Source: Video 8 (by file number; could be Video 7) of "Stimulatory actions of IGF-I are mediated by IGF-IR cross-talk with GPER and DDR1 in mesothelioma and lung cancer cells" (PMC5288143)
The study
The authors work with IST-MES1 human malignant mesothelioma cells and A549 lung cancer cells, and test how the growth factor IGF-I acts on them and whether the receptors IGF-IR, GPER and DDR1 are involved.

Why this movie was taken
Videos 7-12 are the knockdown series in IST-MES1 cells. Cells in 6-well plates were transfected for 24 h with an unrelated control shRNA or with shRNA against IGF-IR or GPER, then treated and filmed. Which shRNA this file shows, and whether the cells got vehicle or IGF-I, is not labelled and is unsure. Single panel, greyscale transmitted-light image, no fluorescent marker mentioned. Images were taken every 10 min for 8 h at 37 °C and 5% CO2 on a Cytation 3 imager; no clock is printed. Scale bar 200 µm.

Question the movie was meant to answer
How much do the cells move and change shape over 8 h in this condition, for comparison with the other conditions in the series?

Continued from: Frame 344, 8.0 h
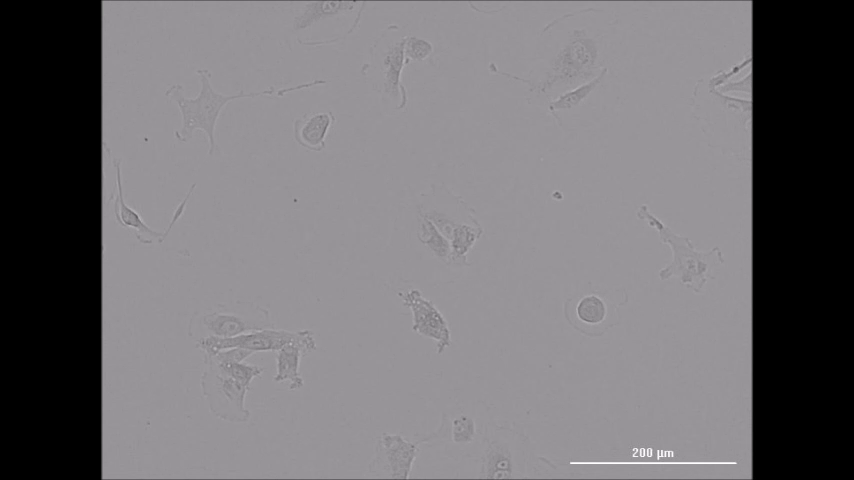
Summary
IST-MES1 cells crawl when actin pushes the front out, adhesions hold it, and myosin pulls the rear in. Most cells here show the pushing and pulling but rarely combine them into travel.

The spindle cell shortens by about a third between 0.0 and 4.1 h, mainly from its tail, then partly re-extends that end around 5 h. The central cluster resolves into two or three closely bordered cells by 3.4 h; its right-hand cell compacts at about 5.5 h and stays compact, undivided. The small compact cell alternates between thick and flat until about 5.1 h, then settles as an oval within a thin skirt. The wedge-shaped cell of the lower-left island recoils once, between 6.3 and 6.5 h, and has partly re-spread by 7.5 h. The round-skirted cell's lens-shaped body gradually becomes a near-circular disc.

The far-left cell is the exception: its body moves about 50 µm relative to debris while one trailing tip stays nearly fixed. I saw no division in the cells followed. Weak adhesion or short-lived polarity probably limits travel, but neither was measured.

Six of the 48 pictures are repeats: those at 5.8, 6.0, 6.1, 6.8, 7.0 and 7.2 h show 5.1, 5.3, 5.6, 5.5, 6.3 and 6.5 h again. Changes into and out of them are not biology, and elapsed times after about 5.6 h are uncertain.

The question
The movie answers this for one condition. Its opening title reads vehicle and shRNA with no target named, so it is probably the control baseline. The neighbouring file s007 is the same clip, so no IGF-I comparison comes from this pair. Shape change is frequent and large, whereas net travel is small for most cells. Comparing 0.0 with 8.0 h and subtracting a field shift of nearly 20 µm, the spindle, round-skirted and small compact cells end within roughly 5-15 µm of where they began. The far-left cell's 50 µm averages about 0.1 µm/min, but it barely moves in the first hour and reaches about 0.2 µm/min between 3.3 and 5.5 h. The 0.0, 4.1 and 8.0 h frames show the spindle cell shortening and the far-left cell advancing; 6.3, 6.5 and 7.5 h show the recoil and recovery. These are estimates from a few cells. Whether IGF-IR, GPER or IGF-I changes this behaviour needs the companion movies.

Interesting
1. Single cells compact without dividing. The small compact cell rounds at 4.1 h and is flat again by 4.4 h; the cluster's right-hand cell stays contracted. In other interphase cells, partial loss of adhesion triggers actomyosin contraction and further rounding (PMC10165398), so weak adhesion may start it here. I am confident of the shape changes, not the cause. A RhoA biosensor with labelled paxillin, plus ROCK inhibition, would test it.

2. The spindle cell's bead stays put, is reeled in along a thread after about 1.9 h, and the cell later extends toward it. The thread is probably a retraction fibre guiding re-growth; the bead could be a migrasome, a vesicle that forms on such fibres and can tether them (PMC5674152). I am fairly sure of the thread, unsure of guidance or identity. Membrane and integrin labels, TSPAN4 imaging and laser cutting could test these ideas.

3. The far-left cell travels while a tail tip holds and a swelling slides about 19 µm bodyward along its thread between 4.8 and 6.7 h, then partly back. The swelling may be cytoplasm shifted by tension, while a durable adhesion delays rear release. I am confident of the movement, and moderately so of this explanation. Imaging cytoplasmic GFP with paxillin, then cutting the tether, would show whether the anchor restrains travel.

